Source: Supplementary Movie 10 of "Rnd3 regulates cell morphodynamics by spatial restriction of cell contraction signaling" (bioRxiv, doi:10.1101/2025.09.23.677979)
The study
The authors image GTPase activity sensors in living A431 cells (a human cell line) on fibronectin-coated glass, and perturb Rho, Rac1 and the unconventional Rho-family GTPase Rnd3 to study how these signals relate to each other and to cell edge movement.

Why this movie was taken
It shows a cell treated with an siRNA against Rnd3 (label siRnd3.7), to be compared with a control cell filmed in a separate movie. Green is the Rho activity sensor (mCherry with two Rho-binding domains), which moves from the cytosol to the plasma membrane where Rho is active, so it is locally brighter there. Magenta is a volume marker (free mCitrine), which has no activity readout and serves as a reference. Colours are assigned for display. Single panel, TIRF microscopy, which shows the part of the cell close to the glass. One frame every 10 s, 180 frames, clock 00:00 to 29:50 min:s. Scale bar 10 µm.

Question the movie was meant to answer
Where and when is Rho active in the attachment area of a cell with reduced Rnd3, and how does this relate to movement of the cell edge?

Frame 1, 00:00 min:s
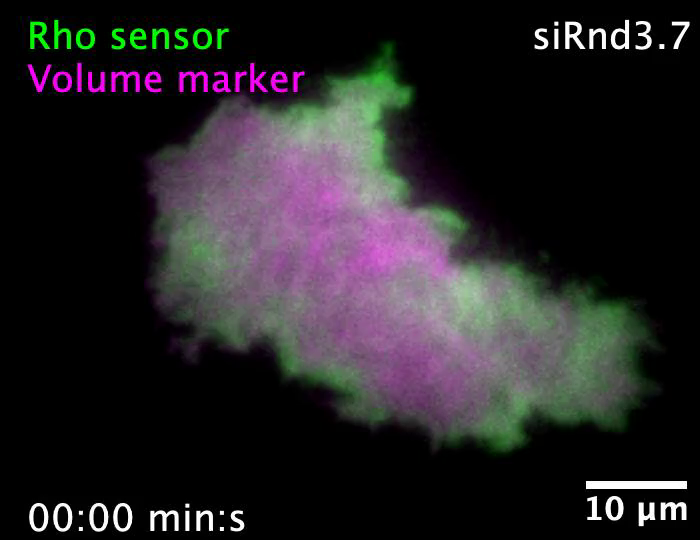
Rho in this attached A431 cell is probably active in several separate zones, mostly along its margin. Rho cycles between an inactive GDP-bound and an active GTP-bound form. At the membrane, active Rho engages ROCK, which drives myosin II contraction, and formins, which assemble actin; Rac1 instead promotes branched actin and protrusion. Rnd3 stays GTP-bound, and in other cells it restrains Rho signalling by stimulating p190RhoGAP and inhibiting ROCK1. Depleting it tests whether this brake shapes where Rho switches on, how long it stays on, and whether the edge then retracts.

The cell is spread and elongated, roughly 55 µm long, with a ragged, lobed outline. The Rho sensor outweighs the volume marker along the pointed projection and the concave edge beside it, in small lobes along both flanks, and across much of the narrower end. A softer patch lies inside the broad end, so enrichment is not confined to the border. The volume marker dominates the centre, where cytosol probably fills more of the illuminated layer; thin margins could therefore exaggerate the sensor's apparent enrichment. One frame cannot show whether these edges are advancing or retracting, nor, without the control, what Rnd3 loss has changed.

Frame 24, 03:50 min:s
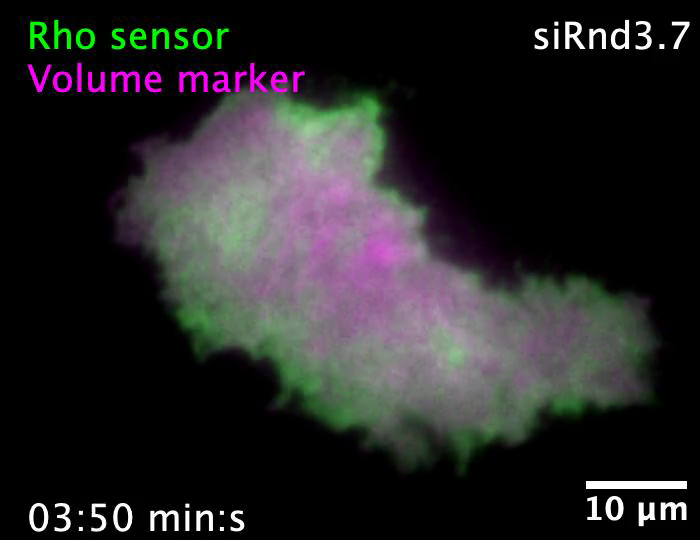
Rho stays active along the concave side of the broad end as that side pulls in, consistent with local Rho-driven contraction. The sensor-rich projection loses its outermost spike by 00:40, holds a shorter tip until 03:10, then withdraws to a blunt corner by 03:50, about 5 µm back. A lobe further along the concave edge is absorbed by about 02:00. Active Rho probably acts here through ROCK and myosin II, but neither is imaged.

The cell gains about as much ground elsewhere. The outer flank of the broad end pushes out about 3 µm, mostly after 03:10, with a margin dominated by the volume marker, so a thin edge does not automatically look Rho-rich; Rac-driven actin branching probably extends it. The lower margin also advances about 3 µm, mostly by 03:20. Its part nearer the neck is weakly enriched, but its lobe is Rho-rich while it advances, so Rho already fails to mark retraction alone.

Sensor patches inside the broad end are short-lived: they change place over tens of seconds, nearly vanish at 03:10 and reappear by 03:50. Rho pulses of this kind are known in other adherent cells, where GEF-H1 amplifies Rho and myosin provides delayed inhibition (PMC7710677). Without the control, none of this can be assigned to Rnd3 loss.

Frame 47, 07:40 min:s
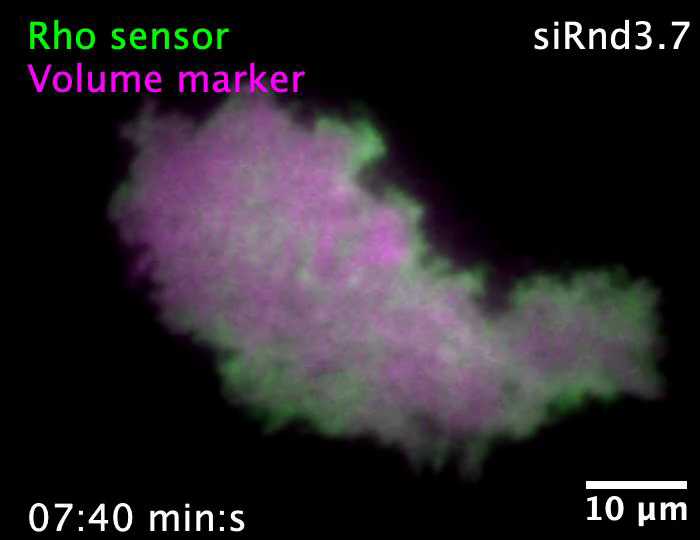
The cell keeps switching Rho on in brief pulses within the broad end. One patch there is absent at 04:50, strong at 05:10 and mostly gone by 05:30. Rise and fall within about 40 s, with little change in outline, are hard to explain by cell thickness and fit Rho activation followed by delayed inhibition.

A larger event then seems to cross the broad end. Rho lines the outer flank at 06:10–06:30, fills the upper broad end at 06:40–06:50, concentrates near the projection's base at 07:00–07:10 and is gone by 07:20. The peak shifts roughly 15 µm in 30 s, about 0.5 µm/s. That looks like a travelling pulse, although neighbouring sites firing in turn could look similar at one frame per 10 s. By 07:40 this end is dominated by the volume marker.

The projection stays sensor-rich until about 07:10 and shrinks to a narrow knob, its upper margin withdrawing about 2 µm, as expected if Rho drives myosin contraction; its enrichment then weakens by 07:40. Yet a sensor-rich lobe advances up to 4 µm into a bay on the opposite flank, fastest at 05:20–06:20, so Rho does not simply mark retraction here. Rho-driven formins may support that protrusion, as proposed for other cells' leading edges, though its thin margin could inflate the signal.

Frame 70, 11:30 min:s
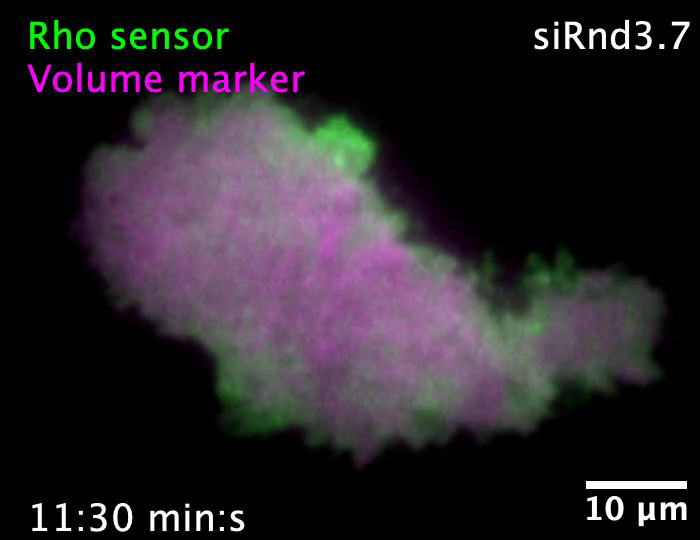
Rho at the projection fires in bursts. Weak at 09:00, the sensor flares from 09:20 to 09:40 over the projection and more than 10 µm into the broad end, retreats to the knob by 10:10, fades, then brightens again by 11:30. Because the outline barely moves during the flare, thinness alone cannot explain it. The tip withdraws only about 1 µm, so Rho activation does not guarantee prompt retraction; adhesions probably hold the tip. Brief patches elsewhere, inside the broad end around 08:00 and 10:50 and near the neck at 09:00–09:30, suggest local excitability continues.

The outer flank of the broad end advances about 3 µm along most of its length, with a margin poorer in sensor than the rest of the cell, again fitting Rac-driven protrusion. Its lower part moves first, mostly by 09:20, and its upper corner follows from about 10:00.

The lower margin beside the neck does the opposite. It becomes Rho-rich at 08:40 and then draws in almost 3 µm by 11:30, as Rho-driven contraction would predict. On the upper side of the narrow end, sensor-rich spikes stand out near the neck by 11:30, probably retraction fibres. The far edge stays put, so the cell is not simply withdrawing this end as a rear.

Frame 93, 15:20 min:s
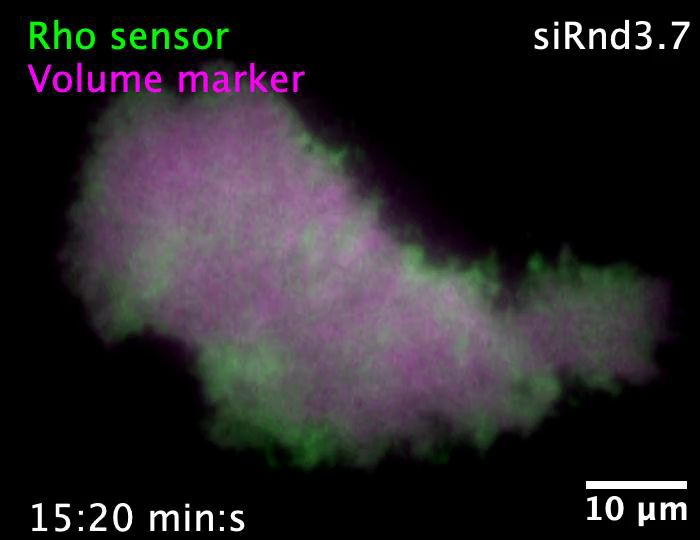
The cell finally withdraws its Rho-rich projection. Rho at the knob is weaker at 12:10 and flares again at 12:30–12:50, together with the adjoining part of the broad end. The knob then shrinks steadily from 12:50, leaving only tufts about 3 µm back by 15:20. Withdrawal after repeated bursts fits Rho-driven myosin tension pulling until adhesions give way; the tufts may be retraction fibres, whose thinness could exaggerate Rho there.

Rho pulses also spread through the cell body. The lower margin beside the neck flares at 12:50, a patch over 10 µm wide fills the region toward the neck at 13:20 and is largely gone by 14:00, and activity near the neck returns at 14:20–14:40, when a separate patch appears inside the broad end. Such recurrence suggests the membrane recovers its excitability within about a minute or so.

The outer flank of the broad end makes the interval's largest move, advancing up to 3 µm with low sensor until its lower corner becomes Rho-enriched at 15:20, so there Rho follows protrusion. The opposite flank's sensor-rich lobe also advances about 2 µm, again showing that Rho is not exclusive to retracting edges.

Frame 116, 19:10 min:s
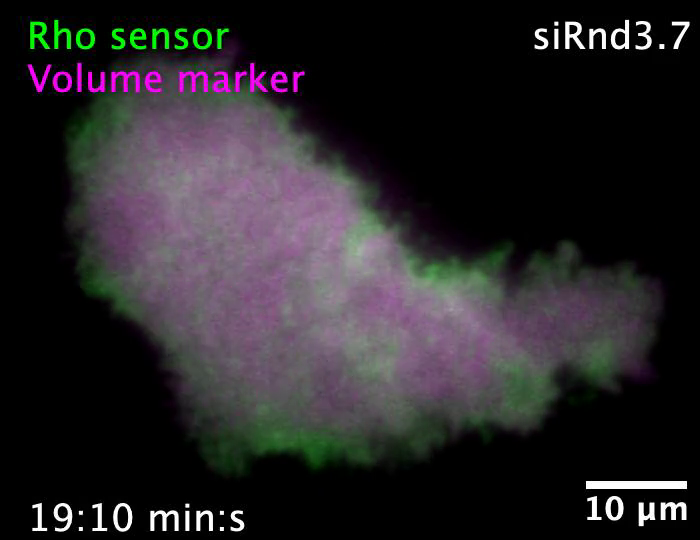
Rho keeps firing in short pulses, and one may travel. The sensor fills the concave margin where the projection stood at 15:50–16:20 and extends inward. A strong patch lights up inside the upper outer corner at 16:30, another lies deeper in the broad end at 16:40, and the whole region is quiet by 17:00. A wave of Rho activation followed by delayed inhibition would explain this, but separate pulses at neighbouring sites could look the same, and the jumps are large for frames 10 s apart. Activity then recurs near the neck at 17:50–18:30, and at 18:40 a patch over 10 µm long flares behind the concave margin and fades by 19:00. That margin barely moves, so a pulse alone does not pull the edge in.

Along the outer flank, Rho arrives as advance ends. The upper outer corner moves out about 2 µm with little enrichment until roughly 17:30; Rho then rises there by 17:50 and the advance stalls. The neighbouring lower corner, already enriched, draws back about 2.5 µm, fastest around 18:30. Both fit Rac-driven protrusion being followed by Rho, the order reported for protrusion–retraction cycles in A431 cells (PMC10724141), though Rac is not imaged. The opposite lobe remains different: it stays Rho-rich while a weakly enriched extension spreads from it into the bay.

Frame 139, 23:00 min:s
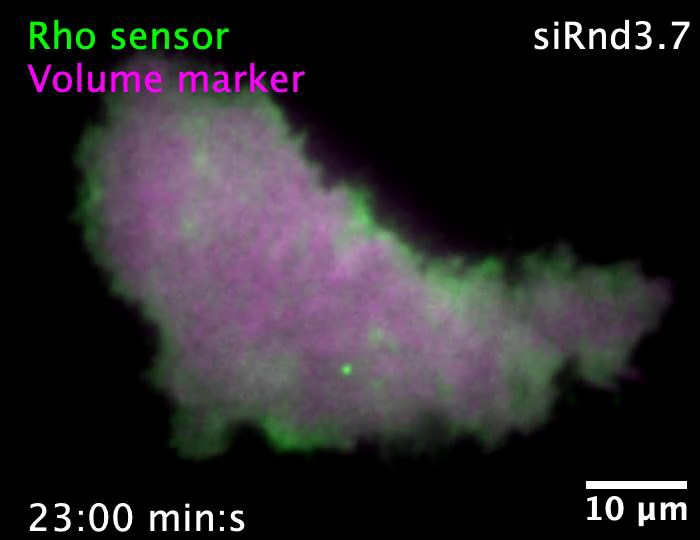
Rho continues to fire in recurrent pulses inside the cell, without moving the nearest margin at once. A patch several micrometres wide toward the neck strengthens by 19:50 and fades by 20:10. At 21:10–21:30 the sensor flares behind the upper concave margin and, separately, at the margin by the neck; at 21:50 it fills the upper outer corner, and at 22:00 the concave edge lights up at one short stretch. Further patches appear above the lower margin and in the upper broad end at 22:20, and have largely broken up by 23:00. Return to similar sites again fits local reactivation after delayed inhibition. The compact spots are different: one appears at 21:40 and recurs in place, and a second arises about 3–4 µm away at 22:30 and is still there at 23:00. They are too small and sharp to be ordinary pulses and may be sensor-bearing vesicles or clusters.

The cell stops gaining attached area and redistributes its outer flank. The flank's middle corner, with a Rho-rich rim, draws back about 2 µm, mostly after 20:40, as Rho-driven contraction would predict. Meanwhile the newer corner beside the lower lobe, with little enrichment, pushes outward by about 2 µm, probably using branched actin. Beside it, the Rho-rich lobe dims at 21:00, recovers by 21:40 and retreats about 2 µm.

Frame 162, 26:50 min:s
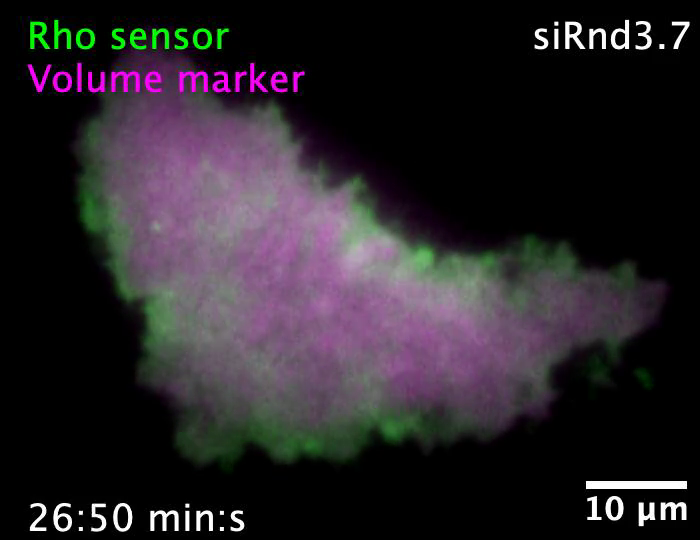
The cell fires a strong Rho pulse at its upper outer corner. A diffuse pulse in the upper broad end at 23:40 fades by 24:20; the corner then flares from 24:40 to 25:00, peaking at 24:50 and reaching inward. Weaker activity spreads down just inside the outer flank, about 15 µm from the corner by 25:20, and lingers there until 25:40. That pace, roughly 0.3–0.5 µm/s, would fit Rho amplification with delayed inhibition trailing behind. The path is quiet at 25:50 before a broad patch appears all at once near the lower lobe at 26:00–26:10, so this last patch is probably a separate pulse rather than the same wave arriving.

The cell edge again responds differently by place. The narrow end withdraws its lower margin by about 3 µm after its lobe becomes Rho-rich around 24:20, leaving isolated remnants, probably still attached to fibronectin. Its tip hardly moves. The flaring outer corner shows no net retraction, while from about 26:20 the bay beside the lower lobe fills in with a Rho-rich margin.

The compact spot stays nearly in place until 25:30, outlasting the pulses and supporting a vesicle or cluster.

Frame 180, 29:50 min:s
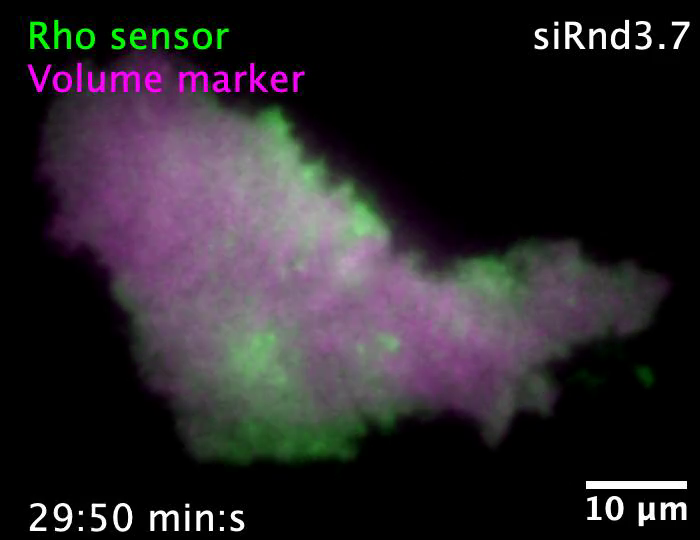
The cell switches its outer flank from Rho activity to protrusion. Active Rho lines the upper outer corner until 27:20 and is nearly gone by 27:50; that corner then advances about 3 µm with a margin dominated by the volume marker. A fall in Rho may release ROCK–myosin tension and let Rac-driven branched actin push, though Rac was not imaged.

Rho fires repeatedly along the concave margin, flaring at 27:50, shifting toward the neck by 28:10, weakening by 28:20, then rising again from 28:50. The margin scarcely moves, so adhesions probably resist the pull. By contrast, the lower margin beside the Rho-rich lobe draws in almost 3 µm, mostly between 27:20 and 29:20, leaving a spike. A new patch appears inside the broad end, next to the lower lobe, at 29:40 and spreads to about 10 µm by 29:50, with a brighter core about half as wide. A new compact spot appears at 28:10 and holds its place until it dims after 29:20, perhaps another vesicle.

Across the movie, Rho activity is pulsatile, both marginal and internal. Retracting margins carry more sensor on average than advancing ones, but the coupling is loose, and the Rho-rich lower lobe is a clear exception. Whether Rnd3 loss causes this needs the control.

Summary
Rho switches on at the membrane, where its effectors ROCK and formins drive myosin contraction and actin assembly. In other adherent cells, GEF-H1 amplifies Rho and myosin provides delayed inhibition, producing pulses (PMC7710677). This cell shows similar dynamics: internal patches typically last about 20 s (for example at 05:10), and activity near the neck recurs within about a minute (13:20–14:40). At the projection, Rho flares at 09:20–09:40 and 12:50, and the knob then withdraws steadily until about 15:00, probably as adhesions yield. Some pulses may travel, as at 06:20–07:10. Meanwhile the broad end's outer flank advances about 10 µm overall, with reversals: it moves out while poor in sensor and stalls or draws back when Rho-rich, suggesting Rac-driven protrusion followed by Rho. Attached area grows by about a quarter until 18:00, then slips slightly. The narrow end's tip stays almost fixed while parts of its flanks draw in, so the cell lengthens and that end narrows. By 29:50 Rho is high along the concave margin, in the lower lobe and in an internal patch, but low along the advancing outer flank.

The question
The movie answers most of this for one cell. Rho is active along the concave margin (00:00, 21:20, 29:50), at the projection until its loss, in the lower lobe, and in transient internal patches (16:40, 29:50). Retracting stretches carry more sensor relative to volume than advancing ones (about 1.5 against 1.3 times the cell's median), in line with Rho following Rac-linked protrusion in A431 cells (PMC10724141). The upper outer corner shows this best: it advances until about 17:30, stalls as Rho rises, and advances again after losing Rho (27:50–29:50). Coupling is loose, however: the 09:20–09:40 flare barely moves the edge, and the Rho-rich lower lobe advances into a bay by 07:40. Thin margins may mislead the sensor-to-volume balance; internal pulses are more convincing. In the companion control cell, Rho pulses at the edge are nearly as frequent, but internal pulses are roughly twenty times rarer. That fits Rnd3 normally keeping Rho quiet away from the edge. It is one cell against one, and the control is a smaller, noisier recording, so Rnd3 loss remains a likely rather than proven cause.

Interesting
1. Rho activity sometimes seems to travel: from the outer flank to the projection at 06:20–07:10 (about 0.5 µm/s), and down from the upper outer corner at 24:50–25:20 (about 0.3–0.5 µm/s), where it fades before a separate patch appears at 26:00. These could be excitable waves; confidence is moderate to low, since neighbouring pulses could look alike at 10 s intervals. Faster imaging and kymographs across many cells, with GEF-H1 depletion or myosin inhibition, would test it.

2. The lower lobe is Rho-rich while advancing (by 07:40 and at 11:30–15:20), but retreats slightly later. Rho–formin assembly may support protrusion there, with local adhesion or Rac setting the outcome. The advance is clear, but the mechanism is a guess. Imaging Rac, myosin and adhesions together, with formin or ROCK inhibition, would separate these possibilities.

3. The narrow end leaves sensor-bearing remnants as its lower margin withdraws (24:20–27:00). They may be adherent retraction fibres, either retaining active Rho or merely too thin to hold much volume marker. Their presence is clear, but Rho activity is uncertain. A Rho-binding-deficient sensor plus a membrane marker and adhesion labelling would distinguish these.

